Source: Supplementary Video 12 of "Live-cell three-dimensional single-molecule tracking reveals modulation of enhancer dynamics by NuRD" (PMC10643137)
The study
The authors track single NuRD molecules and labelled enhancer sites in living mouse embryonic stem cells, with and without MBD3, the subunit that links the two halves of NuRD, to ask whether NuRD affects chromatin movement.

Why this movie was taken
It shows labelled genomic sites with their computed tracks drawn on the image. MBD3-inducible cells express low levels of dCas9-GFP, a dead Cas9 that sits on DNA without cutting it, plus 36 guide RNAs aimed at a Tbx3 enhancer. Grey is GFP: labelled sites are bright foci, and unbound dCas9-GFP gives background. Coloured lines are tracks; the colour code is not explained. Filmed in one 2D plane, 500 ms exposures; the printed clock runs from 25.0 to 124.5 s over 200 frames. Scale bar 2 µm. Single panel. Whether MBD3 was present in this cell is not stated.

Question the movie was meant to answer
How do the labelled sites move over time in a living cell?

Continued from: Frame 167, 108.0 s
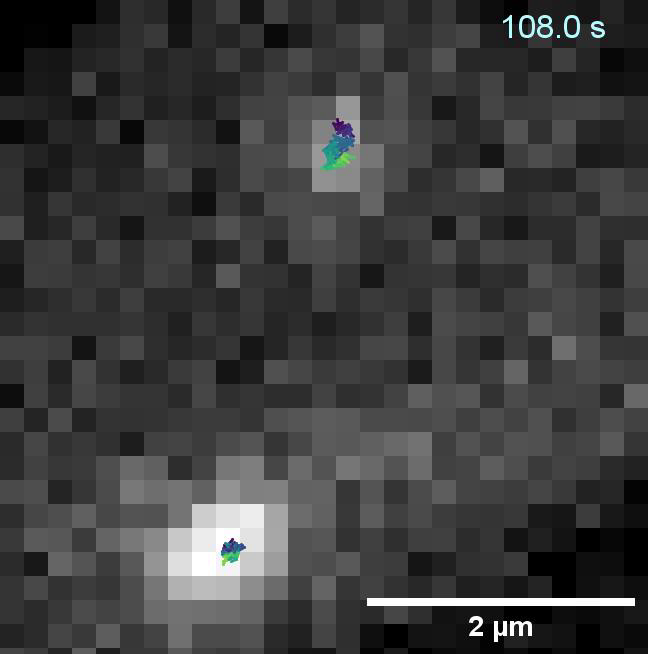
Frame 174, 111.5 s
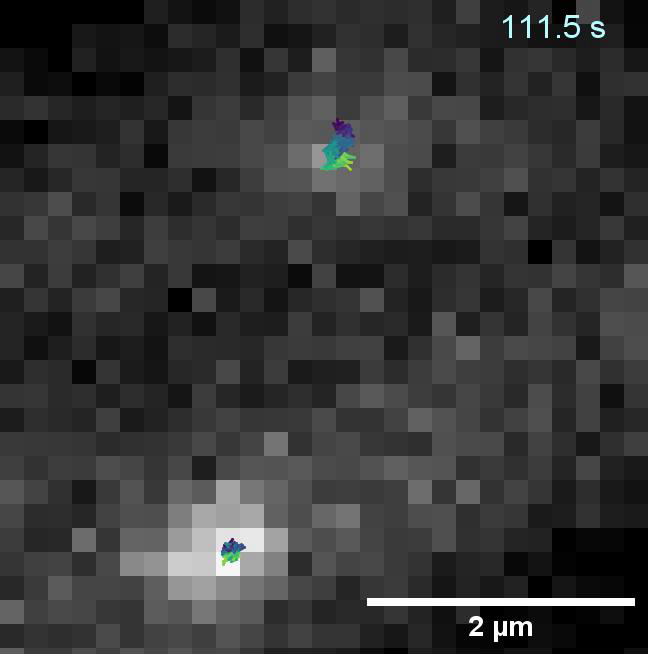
The fainter Tbx3 site keeps to the flank it reached at 98 s but begins to probe its edge, while the brighter site stays caged. By 111.5 s the fainter locus has added short, forked legs that extend about 0.05–0.07 µm beyond the ground it filled up to 108 s, roughly toward its neighbour. They reach about as far along the earlier drift as the opposite flank did, so the locus is broadening the region it visits rather than resuming a steady advance.

Small forays from a held position fit chromatin jiggling on a tether, and the flank has now been occupied for over 13 s. The averaged dCas9-GFP focus moves only about 0.02–0.03 µm, so the prongs mark brief extremes. At 111.5 s the focus is faint and unusually broad; its brightest spot and its fitted centre lie on different sides, so single positions here are poorly defined and localisation error could produce individual prongs.

The brighter site's new legs stay within its knot and its 105.5 s spur grows no further; its averaged focus keeps the displacement it had reached, without adding to it. The loci remain about 3.0–3.1 µm apart.

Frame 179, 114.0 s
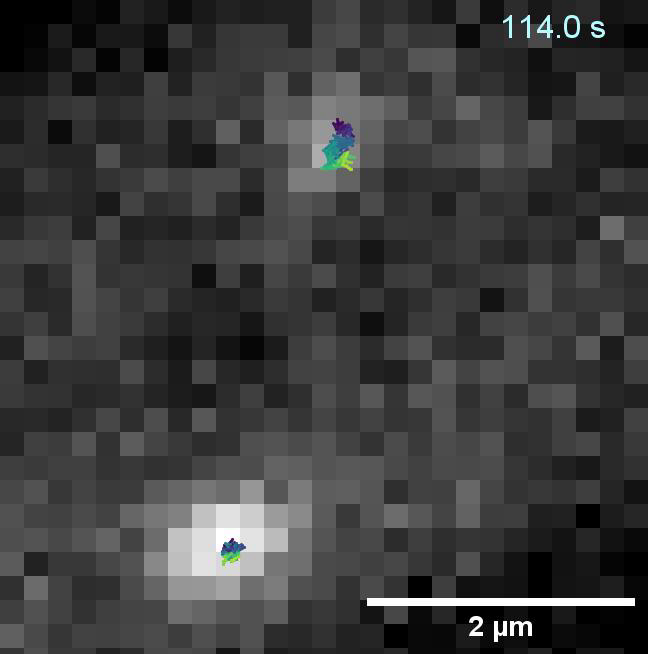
Both Tbx3 sites jiggle within ground they already hold, and neither reaches a new area in these 2.5 s. The fainter locus goes back over the forked legs it had put out by 111.5 s: new steps thicken the fork and fill the gaps between its prongs without clearly passing their tips. Repeated visits make it more likely that this edge belongs to the space the chromatin tether currently allows, and less likely that each prong was an isolated bad localisation. The locus has now stayed on this flank for about 16 s.

The dim dCas9-GFP focus shifts back and forth between exposures and lies well back toward older ground at 114.0 s, but its average over 112–114 s remains on the flank held since 98 s. The constant offset between track and focus explains why the brightest part so often appears on the other side.

The brighter site's latest steps fall in the part of its knot facing away from its neighbour and leave the outline unchanged. That keeps the bias seen since 83 s but adds no further creep. The loci remain about 3.1 µm apart.

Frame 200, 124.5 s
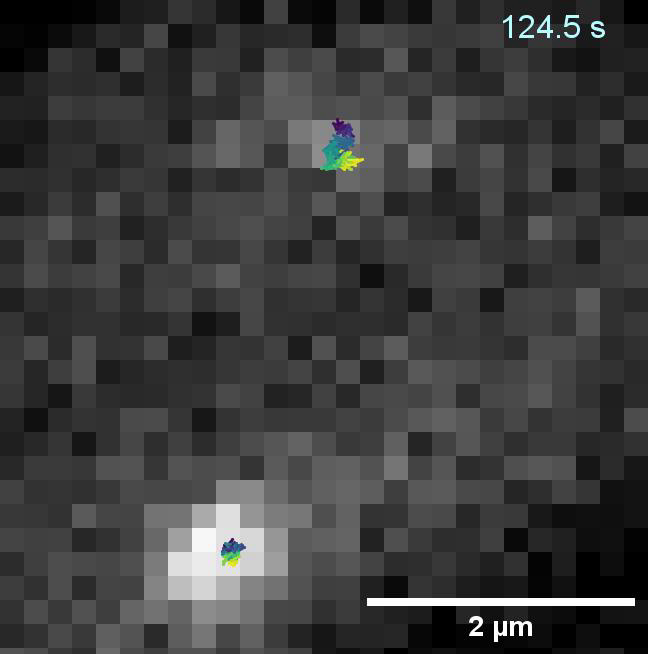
The fainter Tbx3 site makes one more sideways foray, while the brighter one stays caged. Until 119 s the fainter locus revisits its fork. By 119.5–120 s it has put out a spur about 0.07 µm beyond its flank, away from the side it left at 98 s, and later legs fill the spur's base. Its averaged dCas9-GFP focus scarcely moves sideways, and it is very dim by 124.5 s, so the spur is a brief excursion at most and localisation error remains possible.

The brighter site's newest legs gather at the edge facing away from its neighbour and extend it by no more than about 0.02 µm, so the slow bias since 83 s persists.

Over about 100 s the averaged foci have shifted roughly 0.28 µm (fainter) and 0.14 µm (brighter) in much the same direction, and their separation has gone from 3.2 µm to just under 3.0 µm at 88–94 s and back to 3.1 µm. In the companion whole-nucleus film the end of the nucleus beyond the fainter site draws in by about 0.28 µm over the same time, enough to account for about two-thirds of the fainter site's shift and nearly all of the brighter's. Fast, confined jiggling in a slowly deforming nucleus, with some local wandering of the fainter locus, probably explains both. With MBD3 status unstated, this cell cannot reveal NuRD's contribution.

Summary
The two dCas9-GFP foci lie in one embryonic stem cell nucleus and probably mark Tbx3 enhancer alleles. Thermal and ATP-driven forces jostle each locus, while its chromatin fibre and crowded surroundings pull it back. From 25 to about 46 s both sites jiggled within knots roughly 0.1–0.15 µm across, and a large step by the fainter site, drawn at 33.5 s, reversed within about a second. Between 47 and 52.5 s the fainter site left this ground. Its cage then shifted in stages: sideways from about 70 s, farther along by 87.5 s, and to the opposite flank by 98 s, where it stayed with small forays until 124.5 s. Its net shift was about 0.28 µm. The brighter site stayed compact, shifting about 0.14 µm in broadly the same direction. Their separation fell from 3.2 to just under 3.0 µm at 88–94 s and ended at 3.1 µm. The companion film of the whole nucleus (Supplementary Video 10) shows the nuclear end beyond the fainter site drawing in by about 0.28 µm over the same time. Fast, tethered jiggling in a slowly deforming nucleus, plus some local wandering of the fainter locus, probably explains the movie.

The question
The movie answers the question partly. Labelled sites jiggle locally, often reverse, and sometimes relocate slowly; they do not cross the nucleus. The compact knots at 36.0 s show short-term confinement. By 65.0, 100.0 and 124.5 s the fainter track has spread well away from its oldest knot, while the brighter track remains small, and the foci averaged over several seconds confirm both shifts. Much of that slow movement is shared with the nucleus, so the drawn tracks, which are 2D and uncorrected for nuclear motion as far as stated, overstate local chromatin movement. Most single steps are smaller than one pixel; position error is roughly 0.03 µm per axis at the dim site and 0.015 µm at the bright one. Distances use the printed scale bar, and the bar in the companion film implies values about 1.5 times larger. Two sites in one cell cannot establish a diffusion law, and with MBD3 status unstated they say nothing about NuRD's effect.

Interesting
First, the fainter locus's steady advance parallels the retraction of the nearby nuclear end, whereas its sideways relocation near 70 s and swing near 96–98 s exceed what the surrounding nucleus does. I am fairly confident of the shared part and moderately confident that some relocation is local. A second nuclear marker, such as a labelled histone, filmed in 3D would allow nuclear deformation and tilt to be subtracted.

Second, two apparently equivalent sites wander to different extents. Part of the contrast arises because the nuclear end near the fainter site moves more than the middle, where the brighter one lies, and part from poorer localisation of the dim site. Alleles may also differ in transcription, replication or local compaction. Confidence in a true allelic difference is low. Many allele pairs matched for brightness and corrected for nuclear motion, with a nascent Tbx3 RNA reporter and a replication marker, would test this.

Third, the fainter focus loses about a third of its peak signal over the movie, while its spot broadens and its total signal shows no steady fall; the brighter focus keeps its peak. That favours movement out of focus, or blurring by motion, over bleaching or dCas9 loss. Confidence is moderate. Fast 3D imaging would test it, and photobleaching recovery at the foci would show how quickly dCas9 exchanges.

